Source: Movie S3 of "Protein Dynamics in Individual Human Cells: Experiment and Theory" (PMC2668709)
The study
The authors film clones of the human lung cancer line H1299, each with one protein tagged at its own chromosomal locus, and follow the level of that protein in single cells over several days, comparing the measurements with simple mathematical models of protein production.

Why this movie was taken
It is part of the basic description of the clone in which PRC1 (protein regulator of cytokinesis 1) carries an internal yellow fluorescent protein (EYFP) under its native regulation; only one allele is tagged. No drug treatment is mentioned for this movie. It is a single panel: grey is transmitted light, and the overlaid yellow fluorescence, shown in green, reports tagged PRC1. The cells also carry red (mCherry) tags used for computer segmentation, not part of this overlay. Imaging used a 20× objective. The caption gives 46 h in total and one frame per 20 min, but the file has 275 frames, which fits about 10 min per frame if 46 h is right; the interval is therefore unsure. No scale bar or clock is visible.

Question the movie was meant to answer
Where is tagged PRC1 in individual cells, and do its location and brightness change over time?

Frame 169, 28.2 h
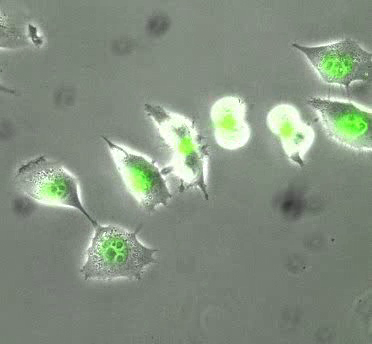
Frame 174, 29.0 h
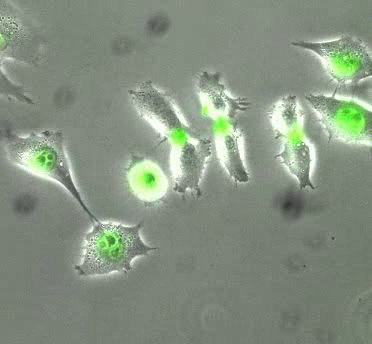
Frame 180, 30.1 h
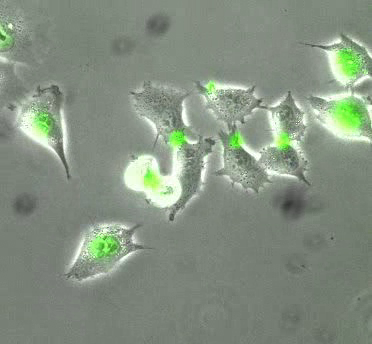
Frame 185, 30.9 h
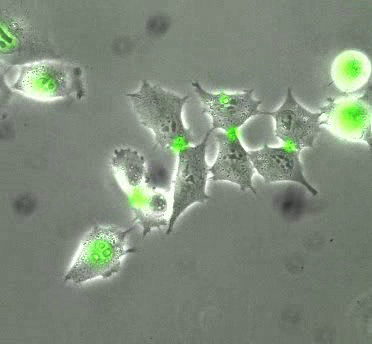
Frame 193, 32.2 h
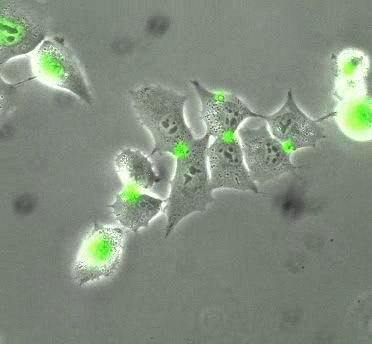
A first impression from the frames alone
One daughter nucleus stays almost without PRC1 for about 18 h while its neighbours refill. Seen: this nucleus is nearly empty at 35-37 h, and still very faint at 43.3-46.0 h. Its probable sister, with several small nucleoli, and the cell below have clear though weak nuclear PRC1 by then, and first-pair nuclei born at nearly the same time are far brighter. Known: PRC1 is a cell-cycle-regulated gene that is low in G0/early G1. Inference: this cell may have entered a long G1 or quiescent-like state that its sister did not, or may have low expression from the tagged allele. H1299 lacks p53, so a p53-independent pause would be of interest. The notes do not single this cell out.

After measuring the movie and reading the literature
One daughter cell restarts PRC1 late
One daughter cell shows no clear nuclear PRC1 until about 12 to 14 hours after birth, then starts making it roughly 2 hours after her sister and more slowly, so she is a late, weak starter and not a cell shown to have stopped cycling.

The decisive test, whether this cell later divides, cannot be run: the film ends when she is about 18 h old. No cell-cycle marker or untagged PRC1 is available either. The idea of a quiescent-like state is therefore untested, and lasting quiescence is not supported.

PRC1 helps split a dividing cell. In this clone the tagged protein disappears after division and is made again later. The first reader saw one daughter nucleus stay nearly empty for about 18 h.

The sister pair is real: the midbody sits between the single-nucleolus cell (H) and her sister (G), and both can be followed to the end. I measured them in movie S2, the same field without the phase overlay.

H is the latest and dimmest of 6 daughters measured, but she does refill. Her nucleus stays near background at frames 212-240 (1.1 against 0.5 in empty areas), then climbs from about 12.4-13.8 h after birth, depending on the threshold. With midbody spots masked, onset falls at about 6, 9, 10, 12 and 14 h in the 5 daughters where it could be timed; the sixth was already bright. G leads H by about 2 h, stable when the measuring disc is moved. By the end H holds about half of G's nuclear signal, so a flatter nucleus explains little. The neighbours' head start is thus graded, not a clean split between refilling and empty cells, though five cells cannot exclude two groups.

Two results go against a simple delay. H rises most slowly of the three compared (2.6 against 3.6 and 5.7 units per hour), and shifting G's curve in time does not match H within noise. A lower production rate is likely to contribute. A quadratic fit also put H's start earlier, at frame 228.

The source paper makes variable PRC1 onset a main result, with slow gene switching as its explanation, a cell-by-cell plot from under 1 h to 12 h, and a wide spread of rates. H lies slightly beyond that plot, measured by a different method. I found no sister comparison there. Differing G0/G1 choices between sisters are already published, including in p53-deficient PC3 cells.

Seen: one daughter of one pair starts later and rises more slowly. Inferred: she is the late end of a known spread. Untested: whether the cause is a long G1, a brief pause or the tagged allele.

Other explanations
1. Lasting quiescence within the film. Not supported: tagged PRC1 accumulates for the last 4-5 h. PRC1 is a target of the cell-cycle activators MuvB, B-MYB and FOXM1 in breast cancer cells (PMC5355254), so a rise suggests cycling, by inference. Not dividing by 18 h is uninformative: the paper's mean cycle is 21.6 h and cycles I estimated here are about 23-28 h.
2. Transient pause or long G1 that ended by about 13 h. Not excluded (about 10-15% for a true G0-like pause); the late onset and low slope are compatible. It overlaps with the best explanation and needs a cycle marker.
3. Slow switching or low output of the single tagged allele with a normal cycle. Fits the paper's model and the low slope; not separable here.
4. Dilution in a larger nucleus. Minor: area is 11% larger, integrated signal still 0.54 of the sister.
5. Overlay contrast, phase background or bleaching. Rejected as the cause: present in S2; paper gives about 3% bleaching. Right-edge shading of 2-3 units was subtracted but adds uncertainty of that order to H's onset.
6. Wrong sister or birth time. Unlikely.
7. Midbody remnant in G. It inflated G in unmasked traces at f233-239; with spots masked G still leads.

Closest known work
Nearest: PMC2668709 (source, opened). Same clone, same late and variable PRC1 onset, same spread in rates. Left as new: only that 1 sister pair differs by about 2 h and that 1 cell starts slightly later than the plotted 12 h.

PMC8703172 (opened at passages): sisters make asynchronous G0/G1 choices, including 30% in p53-deficient PC3 cells, within 1-6 h of each other; a G0 reporter in another line. Already covers the p53-independent pause idea.

PMC4603771 (opened at passages): model of these PRC1 data with unequal division and cell-specific accumulation; no single late sister in the passages read.

PMC5355254 (opened at passages): PRC1 promoter bound by MuvB, B-MYB and FOXM1.

PMC5608403 (search entry only, not opened): cycling versus CDK2-low quiescent cells.

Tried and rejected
Automatic recentring was pulled to the midbody spot in G (about 20-60 at f188-230); replaced by unrefined tracks and masked tracks. A quadratic fit to H gives an earlier start (f228), against the late onset; it also returned a baseline of 2.6 and the direct trace is flat to about f243, so I prefer thresholds and the line fit. Integrated signal before onset is meaningless (segmentation leaks). C's late fall in a check is a disc slipping off a bent nucleus; corrected in a check. First-generation traces are partly contaminated by midbody spots and are not used for counts. Masking can remove part of a nucleus near a spot. ANLN comparison: one large flat cell drops from about 19 to 10 above local background over f127-235 and does not refill (8 sampled frames); a different protein, so it only shows what lack of refilling looks like.

